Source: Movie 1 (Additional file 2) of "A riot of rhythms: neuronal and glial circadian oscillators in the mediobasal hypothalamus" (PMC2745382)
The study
The authors culture brain slices from adult PER2::LUC knock-in mice, in which the clock protein PER2 is fused to luciferase, and record light output to study clock protein expression in the mediobasal hypothalamus, a region that controls feeding and metabolism.

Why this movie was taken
It is a long recording of one 300 µm coronal slice culture, kept at 37°C in darkness with luciferin and imaged with an EM-CCD camera through a 20x objective. Brightness (shown in green) reports PER2::LUC level. The explant contains the dorsomedial, ventromedial and arcuate nuclei, the median eminence/pars tuberalis and the third ventricle lining; none is labelled in the frames. Single panel with a printed clock, 0 to 326 h. Forskolin (10 µM, adenylate cyclase activator) was added at 186 h; the methods describe such treatments as a complete medium change. The caption says one frame every 30 min, but this file has 164 frames, about 2 h apart if evenly spaced. No scale bar seen in the two frames checked.

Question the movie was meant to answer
How does PER2::LUC light from the tissue and from individual cells behave over days in culture, and does forskolin alter it?

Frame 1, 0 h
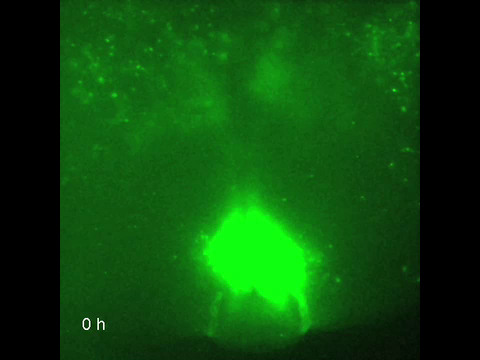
This slice holds the mediobasal hypothalamus: arcuate, ventromedial and dorsomedial nuclei around the third ventricle, with the median eminence and pars tuberalis at its base. Its neurons and glia, ventricle-lining cells and endocrine cells can each carry a molecular clock. From other work, CLOCK and BMAL1 drive *Per2*, PER2 joins CRY to repress that drive, and PER2 degradation restarts the cycle about daily. The luciferase fusion makes PER2 abundance visible as light, given luciferin, ATP and oxygen.

Isolated from the suprachiasmatic nucleus and kept in darkness, the slice tests whether these clocks run, and agree, unaided. Forskolin will later raise cAMP, which can induce *Per* through CREB and so might shift or resynchronise cells, although the accompanying medium change can reset clocks too.

At the start, PER2::LUC is very unevenly distributed. A mass astride the ventral midline, probably both arcuate nuclei with the ventricular lining between them, glows so strongly that it saturates, hiding differences among its cells. The paler dome beneath it is probably the median eminence/pars tuberalis. Two diffuse patches flanking the dorsal midline sit where the dorsomedial nuclei should be, and scattered cells farther dorsolateral, of uncertain identity, resolve as separate points. The dim tissue between probably includes the ventromedial nuclei. Dim cells may have low expression or simply be near their trough; one time point cannot reveal rhythm or phase.

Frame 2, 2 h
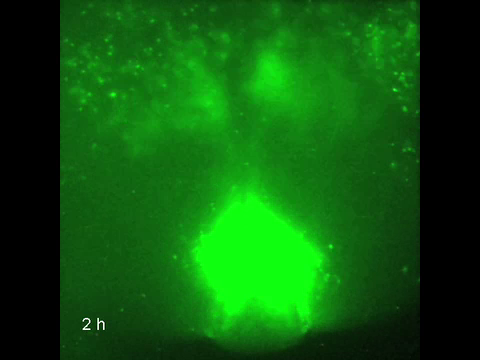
PER2 is accumulating through much of the slice, consistent with clock cells on the rising limb of their cycle, where newly made PER2 outpaces its degradation. Both diffuse cell groups flanking the midline glow clearly brighter within 2 h, as does tissue at the margins of the ventral mass. That mass has not grown: cells at its edges, including the strands reaching toward the base, now emit enough light to join the saturated area, though scattered light exaggerates its spread. Its core could be rising too, but saturation hides this.

The near-simultaneous rise on both sides suggests that these cell groups share a similar phase, perhaps because dissection and fresh medium aligned them. Luciferin entry, warming or an acute *Per2* induction after handling could also lift the light. Dorsolateral cells respond less uniformly: many brighten, while some change little, so a uniform gain in light is not the whole explanation. Only a later fall and a second rise would establish a rhythm.

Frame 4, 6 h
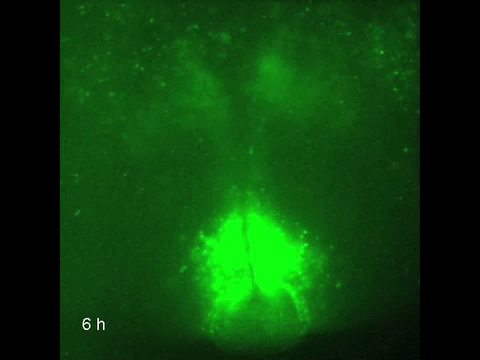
PER2 is now falling across most of the slice, with loss outpacing synthesis. The dorsal midline-flanking groups and many dorsolateral cells dim modestly by 4 h, then more strongly by 6 h, placing their peak near 2 h. The saturated area of the ventral mass shrinks by about a fifth at 4 h and to roughly half its 2 h extent by 6 h, but saturation hides when its core began to decline. From other work, PER-CRY repression cuts *Per2* transcription while phosphorylated PER2 goes to the proteasome, so a fall over hours is plausible. A shared decline also fits a fading response to slicing and fresh medium, or changing luciferin or cell metabolism; a second rise is still needed.

The dimming exposes a dark midline cleft, probably the third ventricle, dividing the ventral mass into two lobes. This supports paired arcuate nuclei with ventricular lining, above a fainter dome that is probably the median eminence/pars tuberalis. Separate cells now resolve at the lobes' margins, and one lobe retains more saturated tissue, suggesting unequal PER2 levels or phase.

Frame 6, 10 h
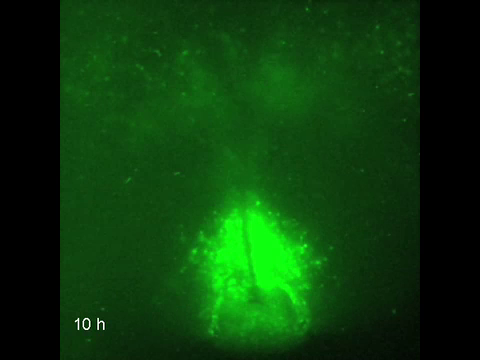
PER2 keeps falling in the dorsal tissue and the paired lobes, but the base of the slice no longer follows. The midline-flanking groups and most dorsolateral cells dim further through 8 h to 10 h. The lobes lose saturated area, fastest in the ventral part of one lobe, which breaks up into separate cells, while the other keeps a saturated core. Meanwhile the dome, probably median eminence/pars tuberalis, edges up at 8 h and looks brighter by 10 h. A strand along one side of it also strengthens, now mirroring its partner; placed on both flanks of the median eminence, these strands probably belong to the pars tuberalis, and less glare from the lobe exposes them too.

Opposite trends make a general loss of luciferin or ATP insufficient as an explanation, and suggest that PER2 synthesis outpaces loss later at the base than in the lobes, a phase difference between regional clocks. Local substrate access could still contribute, and no region has completed a cycle.

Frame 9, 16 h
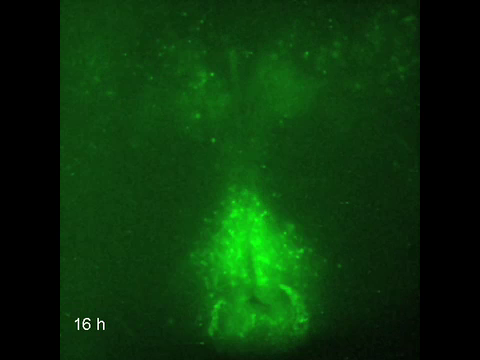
PER2 drains from the paired lobes, probably arcuate nuclei, while other cell groups are already holding or turning upward. The brighter lobe loses most of its saturated core by 12 h and comes closer to its partner by 14 h, so the earlier asymmetry was a modest lag, a higher level, or both. The decline then slows toward 16 h, leaving a mosaic of bright and dim cells, as expected if cells differ in PER2 content or phase. Cells beside the ventricle stay brightest, and the dorsal cleft becomes hard to see, either because its lining emits more or because the slice relaxes and closes it.

The base keeps most of its light: both strands persist and a granular band emerges across the dome, though falling glare helps reveal it. Both dorsal midline-flanking groups reach their low near 14 h and turn upward by 16 h, one as bright separate cells, its partner as a still diffuse glow. They therefore turn about 2 h or more before the lobes. With their peak near 2 h, renewed PER2 accumulation here would fit a roughly daily clock, but a full second peak is still required.

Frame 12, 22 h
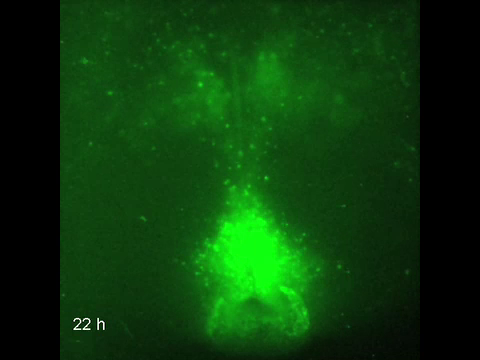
The paired lobes, probably arcuate nuclei, have passed their trough and are accumulating PER2 again. After the low near 16 h, cells along one bank of the ventricle brighten first at 18 h. By 20 h saturation spreads dorsally and toward the partner lobe, and by 22 h one core spans the midline, where scattered light hides the cleft. Those first cells may lead in phase or simply contain more PER2.

Because no fresh medium was reported here, this second rise weakens the fading-handling and luciferin-loss explanations and favours renewed CLOCK-BMAL1 drive as PER-CRY repression lifts. The next peak has yet to appear.

Both dorsal midline-flanking groups brighten too, and separate cells emerge along the midline between them and the lobes, so the rise spans several cell groups. The base does not share it: the strands persist, but the dome's granular band loses definition by 22 h. That fits a different phase, although glare from the lobes could also mask its cells.

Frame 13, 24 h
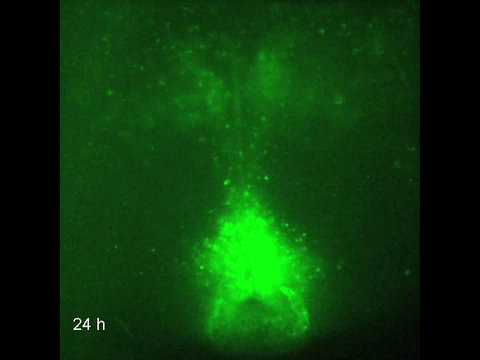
PER2 continues to build up in the paired lobes, probably arcuate nuclei, but more slowly and mainly away from the already saturated core. Between 22 and 24 h, the ventral and lateral parts of the less saturated lobe fill in, while its partner keeps the solid core. Several cells along the lobes' outer margins also stand out more clearly. A thin ventral remnant of the ventricular cleft still separates the two sides, so the apparent fusion is at least partly glare.

The dorsal tissue does not share this gain. Bright separate cells in one midline-flanking group fade, as do several dorsolateral and midline cells, while the diffuse glow of both groups persists. These cells may have passed a second peak near 22 h, roughly a day after the first, ahead of the lobes. Two hours is too short to settle this, and a slight focus change could also blur them. The sides of the dome brighten modestly, but spill from the lobes could account for that.

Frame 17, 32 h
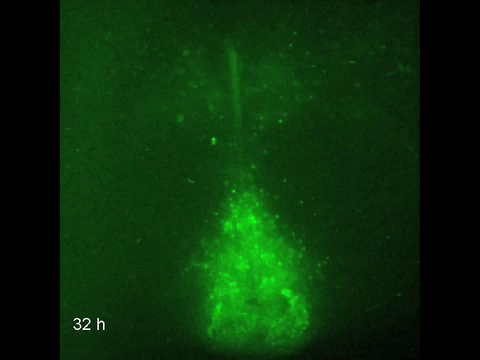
The paired lobes, probably arcuate nuclei, have passed a second PER2 peak near 24 h and now lose PER2 faster than they make it. Their saturated core shrinks by about a quarter by 26 h and collapses by 28 to 30 h, leaving a mosaic at 32 h in which cells at the dorsal tip stay brightest and may lag. The dorsal midline-flanking groups also keep dimming, confirming their earlier turn near 22 h. A second fall, with peaks roughly 20 to 22 h apart, makes a clock much likelier than a handling transient, though saturation and 2 h sampling blur the period.

Cells at the base instead accumulate PER2: by 30 to 32 h the dome turns granular and gains on the lobes, though still dimmer than they are, and it rises as their glare falls, so spill cannot explain this gain. A midline streak between the dorsal groups, probably ependymal cells or tanycytes lining the third ventricle, also brightens a little from 28 h and stands out more as its neighbours fade. The base seems to run several hours later than the lobes, repeating its lag of the first day; the streak may do so too.

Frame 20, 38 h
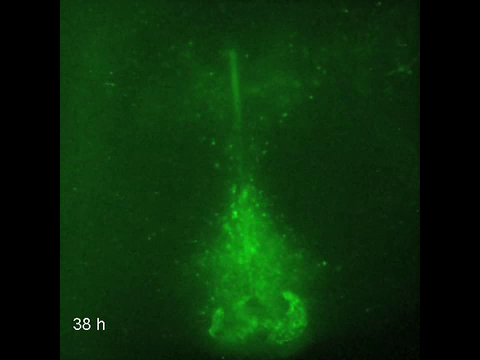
The paired lobes, probably arcuate nuclei, approach their next PER2 trough, while cells at the base hold their PER2 through it. Most lobe cells dim steadily from 32 to 36 h, especially laterally and ventrally, and the loss then slows. By 38 h, separate cells along one bank of the dorsal tip and a diffuse core beside the ventricle remain brightest. This resembles the 16 h mosaic about 22 h earlier, as expected if these cells keep a stable phase lag, though higher expression would also work.

As the lobes fade, granular crescents stand out on both flanks of the base, joined by a ventral band. Their sheet-like, cellular look strengthens the case for pars tuberalis. A faint arc now borders the dark gap above them, perhaps tanycytes around the ventricular recess.

The dorsal midline streak keeps brightening while the tissue beside it stays level, so its cells are accumulating PER2 or luciferase there is becoming better exposed. Below it, one bright cell fades after 34 h while others emerge by 36 to 38 h, so neighbouring cells are not all in phase.

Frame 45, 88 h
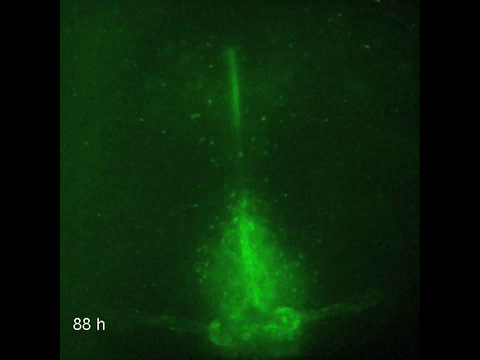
The paired lobes, probably arcuate nuclei, complete two more PER2 cycles without fresh medium. They peak near 47 h and again near 69 h, with lows near 58 to 60 h and 80 to 82 h, and are rising again by 86 to 88 h. Set against the peak near 24 to 26 h, this gives a period of about 22 h. Each peak is dimmer than the last and the core no longer saturates broadly, while the dorsal flanking groups dwindle to faint cells, suggesting weaker rhythms, drifting synchrony, or failing substrate or cells.

As the lobes fade, the third-ventricle lining emerges as a midline streak forking around the recess, supporting an ependymal or tanycyte identity. Its own light dips only about a tenth at the lobes' low near 80 h, while theirs falls by about a quarter, so it stands out by cycling less rather than clearly later. The dorsal stretch of the lining brightens to about 70 h and then eases, with no obvious daily swing.

At the base, the crescents become more compact and curled, one of them rolling toward a rounded body, suggesting pars tuberalis remodelling or slice flattening. Faint lateral strands, detectable from about 66 to 74 h and clear by 82 h, may be meningeal or vascular cells brightening in place or growing outward.

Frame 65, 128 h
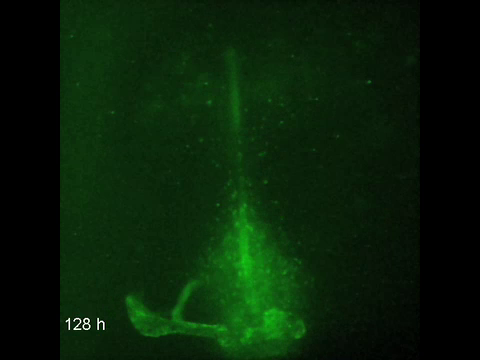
The paired lobes, probably arcuate nuclei, still show a daily PER2 rise, but a weak one, with crests near 91 and 113 h and lows near 103 and 123 h. Separate cells on their lateral margin stand out at 112 to 116 h and fade by 120 to 122 h, about two 22 h cycles after the 69 h peak. The lobes never regain their early brightness, and the dorsal ventricular streak is fainter than at 88 h. Drifting phases, weaker cellular clocks, or failing substrate or cells could each explain this damping.

The larger change is at the base, where both lateral strands shorten. On one side the strand draws inward while thickening into a broad, edged sheet, and a side branch, barely detectable at 106 h, brightens strongly by 128 h. Because the branch's outline is already faintly visible by 112 h, gain of light in place explains more than outgrowth, although its tip later leans toward the lobe. The opposite strand retracts steadily, mostly before 112 h, into a rounded loop. Beside that loop sits a separate compact lump, which is the pars tuberalis crescent now rolled up. This looks like meningeal or vascular tissue contracting and folding, which would concentrate its light, perhaps with added PER2.

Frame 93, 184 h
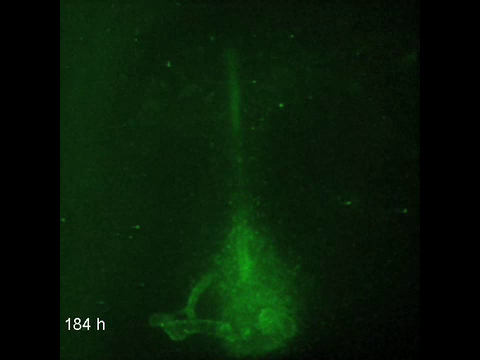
The paired lobes, probably arcuate nuclei, lose the last of their visible rhythm. Weak crests near 134 and 156 h still keep the 22 h spacing, but across 164 to 184 h, almost a full cycle, the lobes emit a low, nearly steady PER2 signal without a clear peak and trough. Few separate cells remain at their margins or in the dorsal tissue, whereas the ventricular streak persists, so lining cells still make PER2 and luciferase still works. Drifting phases could flatten the summed rhythm while cells keep cycling, but weaker oscillators or failing substrate or cells would look similar, especially as so few cells can be followed.

The basal sheet draws inward mostly before 162 h, then only slightly, supporting contraction over outgrowth. It and its branch dim by 182 to 184 h, leaving edge-bright, tube-like outlines that suit vessel walls or folded meninges; a late trough or declining PER2 could explain the dimming. The rolled-up pars tuberalis crescent remains as a rounded body at the base.

This is the baseline for forskolin at 186 h, though fresh medium alone could restore light or align clocks.

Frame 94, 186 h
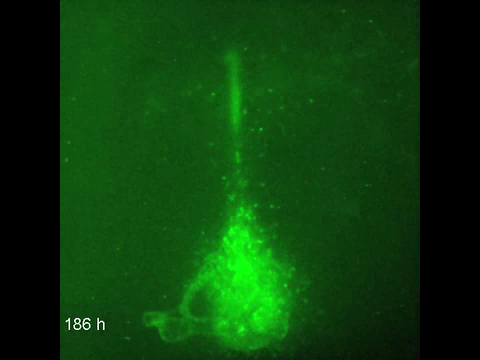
Nearly the whole slice emits far more light within 2 h, coinciding with the forskolin addition and medium change. The lobes, probably arcuate nuclei, brighten about two and a half fold and their core saturates again, while separate cells reappear at their margins, beside the dorsal ventricular streak and in the gap below it. Many cells that looked silent are therefore alive with working PER2::LUC, so cell loss cannot explain most of the damping.

Forskolin-driven cAMP could induce *Per2* through CREB, but so large a jump this soon also suits fresh luciferin and restored metabolism. The ventricular streak and even the dim surrounding tissue gain by a similar factor to the lobes, as expected if the same PER2::LUC simply became better supplied with substrate. The pars tuberalis lump, dome, sheet and branch gain less, about 1.6 to 1.8 fold, so cells may still differ in *Per2* induction, substrate shortage or phase. Part of the rise in dim areas may be background from the new medium.

The basal branch now bows against the lobe and its sheet has buckled, probably displaced by the medium change. Only subsequent cycles can show whether the clocks were realigned.

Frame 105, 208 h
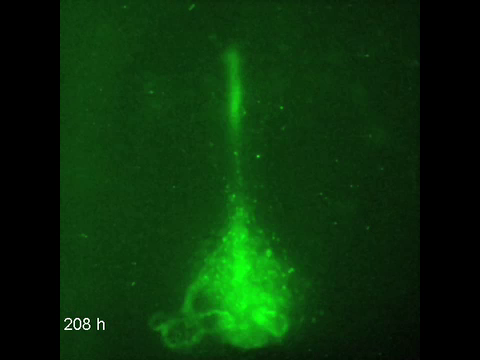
The paired lobes, probably arcuate nuclei, now complete a strong PER2 cycle. They brighten further to 188 h even as the surrounding background fades, are still high at 190 h, fall sharply by 194 to 196 h, bottom out near 200 h, begin recovering by 204 h and climb steeply to a saturated midline core at 208 h. With no further medium change reported, this second rise cannot be a single luciferin pulse, and the surrounding background hardly rises with it.

Renewed CLOCK-BMAL1 drive in many cells together would explain the restored rhythm. The last weak crests before treatment, near 134 and 156 h, predict another peak near 200 h, yet the lobes reach a low then, so the treatment probably moved their phase by about half a cycle as well as strengthening it. Fresh substrate may still magnify the swing. This movie cannot separate forskolin from the medium change. In other arcuate and dorsomedial explants, forskolin raised rhythm amplitude whereas control treatment did not (PMC3084722), although a medium change alone can shift phase in other tissues (PMC3479129).

The ventricular streak also dims near 200 h and recovers by 208 h, with little visible lag. The basal branch changes less, standing out as a beaded band while the lobes fade. Fewer separate cells reappear below the streak, so recovery is uneven.

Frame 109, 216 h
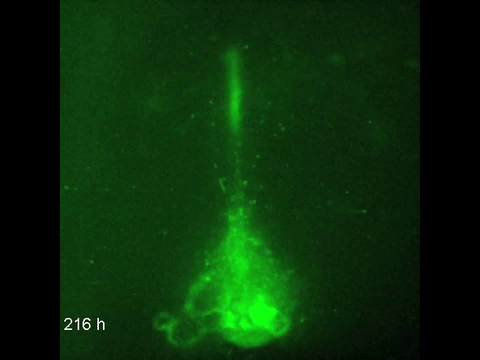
The paired lobes, probably arcuate nuclei, complete a full post-treatment PER2 peak and begin falling together. Cells along the midline and lateral margins brighten through 210 h, the saturated area is widest at 212 h, and most of the midline core has left saturation by 216 h. Against the high signal at 186 to 190 h, this peak comes roughly a day later, supporting a restored circadian cycle. Such a quick, shared turn fits PER-CRY repression and PER2 degradation acting in many cells with aligned phases. The ventricular streak and the basal branch join it: both crest at about 212 h and lose roughly a fifth of their light by 216 h, much like the lobes, so ependymal or tanycyte clocks now run nearly in phase with them. Glare from the lobes may add to the branch's swing.

The alignment is incomplete. A ventral cluster, already bright at 208 h, expands to 212 h and then shrinks but stays saturated at 216 h. It occupies the place of the rolled-up crescent, so it is probably pars tuberalis rather than arcuate tissue. Its cells may turn later or simply hold more PER2 or luciferin, since saturation hides their true peak.

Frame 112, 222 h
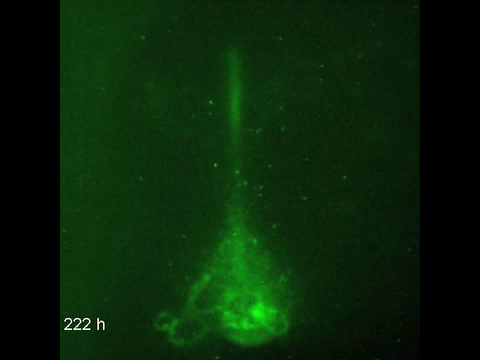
PER2 loss now reaches nearly all the labelled tissue as the paired lobes, probably arcuate nuclei, approach their second trough since treatment. Their midline and dorsal-tip cells dim steeply through 218 to 220 h, then more slowly to 222 h, as expected if PER2 degradation continues while new synthesis stays repressed. The previous low was near 200 h, so this timing fits a cycle of roughly 22 h or slightly longer, though the turn upward has not yet appeared.

The ventral cluster, probably pars tuberalis, is still saturated at 218 h, shrinks by 220 h and largely leaves saturation by 222 h. Its cells therefore also lose PER2, with a later phase, a higher starting level, or both. The ventricular streak fades as strongly as the lobes, and is still dropping at 222 h as they level off, so its ependymal cells or tanycytes have a deep rhythm with at most a slight lag. The dome falls by about a third, again like the lobes, whereas the basal branch falls by about a quarter, suggesting a weaker rhythm there, although less glare from the lobes also lowers its apparent light.

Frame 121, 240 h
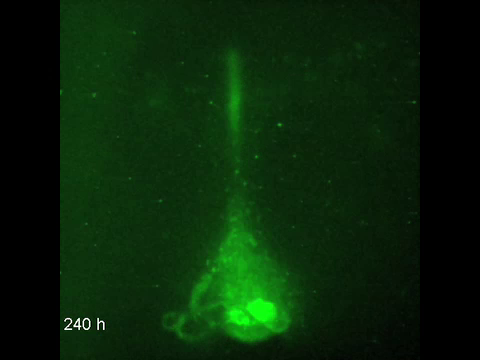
The paired lobes, probably arcuate nuclei, complete another PER2 cycle, their second full one since treatment. They bottom out near 224 h, are climbing by 228 h, peak near 234 h and fall steeply between 236 and 240 h. The previous peak was near 212 h, so the clock still runs at about 22 h. Separate cells at the dorsal tip and lateral margins emerge by 232 h and largely fade by 240 h, showing that many cells remain aligned.

The ventral cluster again turns later. The lobes have roughly similar light at 228 h and 240 h, yet the cluster is modest on the rise and broadly saturated on the fall. A higher PER2 level alone would not explain that difference, so a phase lag of about 2 h is now favoured. Its position, where the basal crescent rolled up, makes pars tuberalis the likeliest source. A smaller neighbouring group on the base behaves likewise.

The ventricular streak peaks near 236 h and then eases slightly, lagging by a similar small amount, while the basal branch dims less than the lobes. Beside the streak, a separate cell that was bright at 220 h is faint by 236 h and brightening again at 240 h, so a few cells of the dorsal flanking groups, probably dorsomedial, are cycling out of step with the lobes.

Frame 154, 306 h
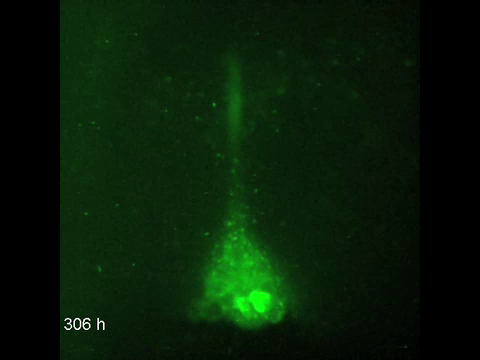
The paired lobes, probably arcuate nuclei, still run a coordinated PER2 rhythm about five days after treatment, but at lower amplitude. Peaks near 257 and 279 h lead to the latest cycle, in which they fall from 284 h to a trough near 290 h, climb by 296 h, are highest around 300 to 302 h and ease by 306 h. Three 22 h cycles from the 234 h peak predict about 300 h, so the period has held. Their core no longer saturates broadly, so the rhythm is damping again, from phase drift, weaker oscillators or falling substrate.

The ventral cluster, probably pars tuberalis, shrinks until about 294 h and is largest near 304 h, so its lag survives several cycles and is now about 3 to 4 h. The ventricular streak slips further: its peaks near 260, 284 and about 305 h are spaced nearer 24 h, so lining cells that started in step with the lobes now trail by several hours. A few separate cells beside the streak, probably dorsomedial, are bright at 290 to 300 h and faint by 306 h, suggesting earlier phases than the lobes. Regional clocks are therefore drifting apart.

The streak is dimmer than at 240 h. The basal branch lies flush with its lobe and the attached folds have faded and drawn in, consistent with continued contraction and declining PER2 or viability there.

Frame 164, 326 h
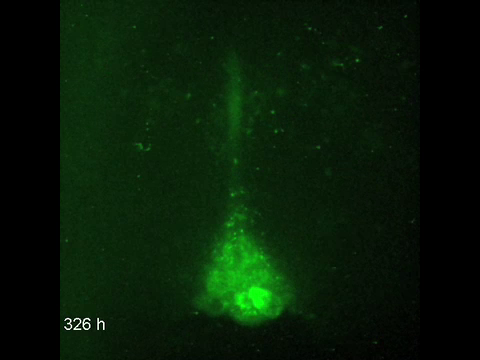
The paired lobes, probably arcuate nuclei, pass another PER2 trough and climb to a new crest as the recording ends, so their clock still runs six days after treatment. They dim from 306 h to a shallow low near 310 to 312 h, begin recovering by 316 h, are clearly brighter by 322 h and level off at 324 to 326 h. That trough and crest each fall about 22 h after the previous ones, but the swing is now small, as drifting phases, weaker oscillators or declining substrate would produce.

Individual cells retain more contrast than the tissue: separate cells at the dorsal tip sharpen from 316 to 326 h. Cells on both sides of the ventricular streak, probably dorsomedial, stand out around 308 to 326 h, some about one cycle after their 288 to 300 h appearance and at different times from one another, so single cells there keep strong rhythms that are not aligned. The ventral cluster, probably pars tuberalis, is smallest only at 314 to 316 h and then refills, preserving its lag.

Renewed rhythm after 186 h was therefore lasting but again damped; without a medium-only control here, forskolin's own contribution remains unresolved in this movie.

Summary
Clock cells of the mediobasal hypothalamus accumulate and clear PER2 about daily, presumably as CLOCK-BMAL1 drive alternates with PER-CRY repression. Paired lobes, probably arcuate nuclei, dominated. They started high, reached lows near 16 and 38 h and peaks near 24, 47 and 69 h, a period of about 22 h. Dorsal midline-flanking cells, probably dorsomedial, turned a few hours earlier and faded by 88 h; basal tissue turned later on the first two days. The ventricular lining brightened slowly without a clear cycle of its own. The lobes' rhythm then damped: weak crests continued near 91, 113, 134 and 156 h, but by 164 to 184 h none was clear.

After forskolin and the medium change at 186 h, light rose about two and a half fold within 2 h in lobes and lining alike. It was highest at 188 h, then fell to a low near 200 h. Lobe peaks followed near 212, 234, 257, 279 and 301 h, still about 22 h apart. Damping returned, and the last small crest was levelling off at 324 to 326 h.

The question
Mostly yes. PER2::LUC clearly oscillates at about 22 h in isolated tissue and damps over days (0 to 184 h). Treatment is followed by immediate brightening (184 to 188 h) and several strong cycles (190 to 240 h), weaker by 290 to 326 h. The proportional first jump suits restored luciferin, but the repeated cycles need working clocks. Earlier peaks, extended at 22 h, predict another near 200 h; the lobes instead reached a low then, so they were probably reset by roughly half a cycle. A second slice from the study, given forskolin late in its recording, revives in the same way. Neither movie separates forskolin from the medium change, which alone can shift phase in other tissues (PMC3479129). In other arcuate and dorsomedial explants, however, forskolin raised amplitude while control treatment did not (PMC3084722). Individual cells rise and fall daily, but few can be followed throughout, so resynchronised phases and strengthened oscillators remain indistinguishable.

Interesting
Regional clocks start together after treatment, then drift apart. By 300 h a ventral cluster trails the lobes by 3 to 4 h, and the ventricular lining, cycling nearer 24 h, trails by several hours. The cluster sits where a basal crescent rolled up between 38 and 184 h, so it is probably pars tuberalis. The lags are fairly certain, though scattered light blurs them. Unsaturated imaging, cell-type staining and separate explants of each tissue would test this.

The dorsal midline-flanking groups glow at 0 and 22 h, fade by 88 h and never recover as groups. Yet separate cells there reappear after treatment and cycle strongly, peaking at different times (for example near 220, 242, 268, 288 and 310 h in one cell). Many cells therefore survive with weak mutual coupling, while others may be lost. Isolated dorsomedial explants also damp faster than arcuate ones (PMC3084722). Viability staining, and slices that retain the suprachiasmatic nucleus, would separate these.

Lateral basal strands shorten, thicken and fold inward from 88 to 326 h. Meningeal or vascular cells may be contracting while keeping PER2 expression. The reshaping is certain, the cell type a guess. Endothelial and fibroblast reporters, with myosin inhibition, would test it.

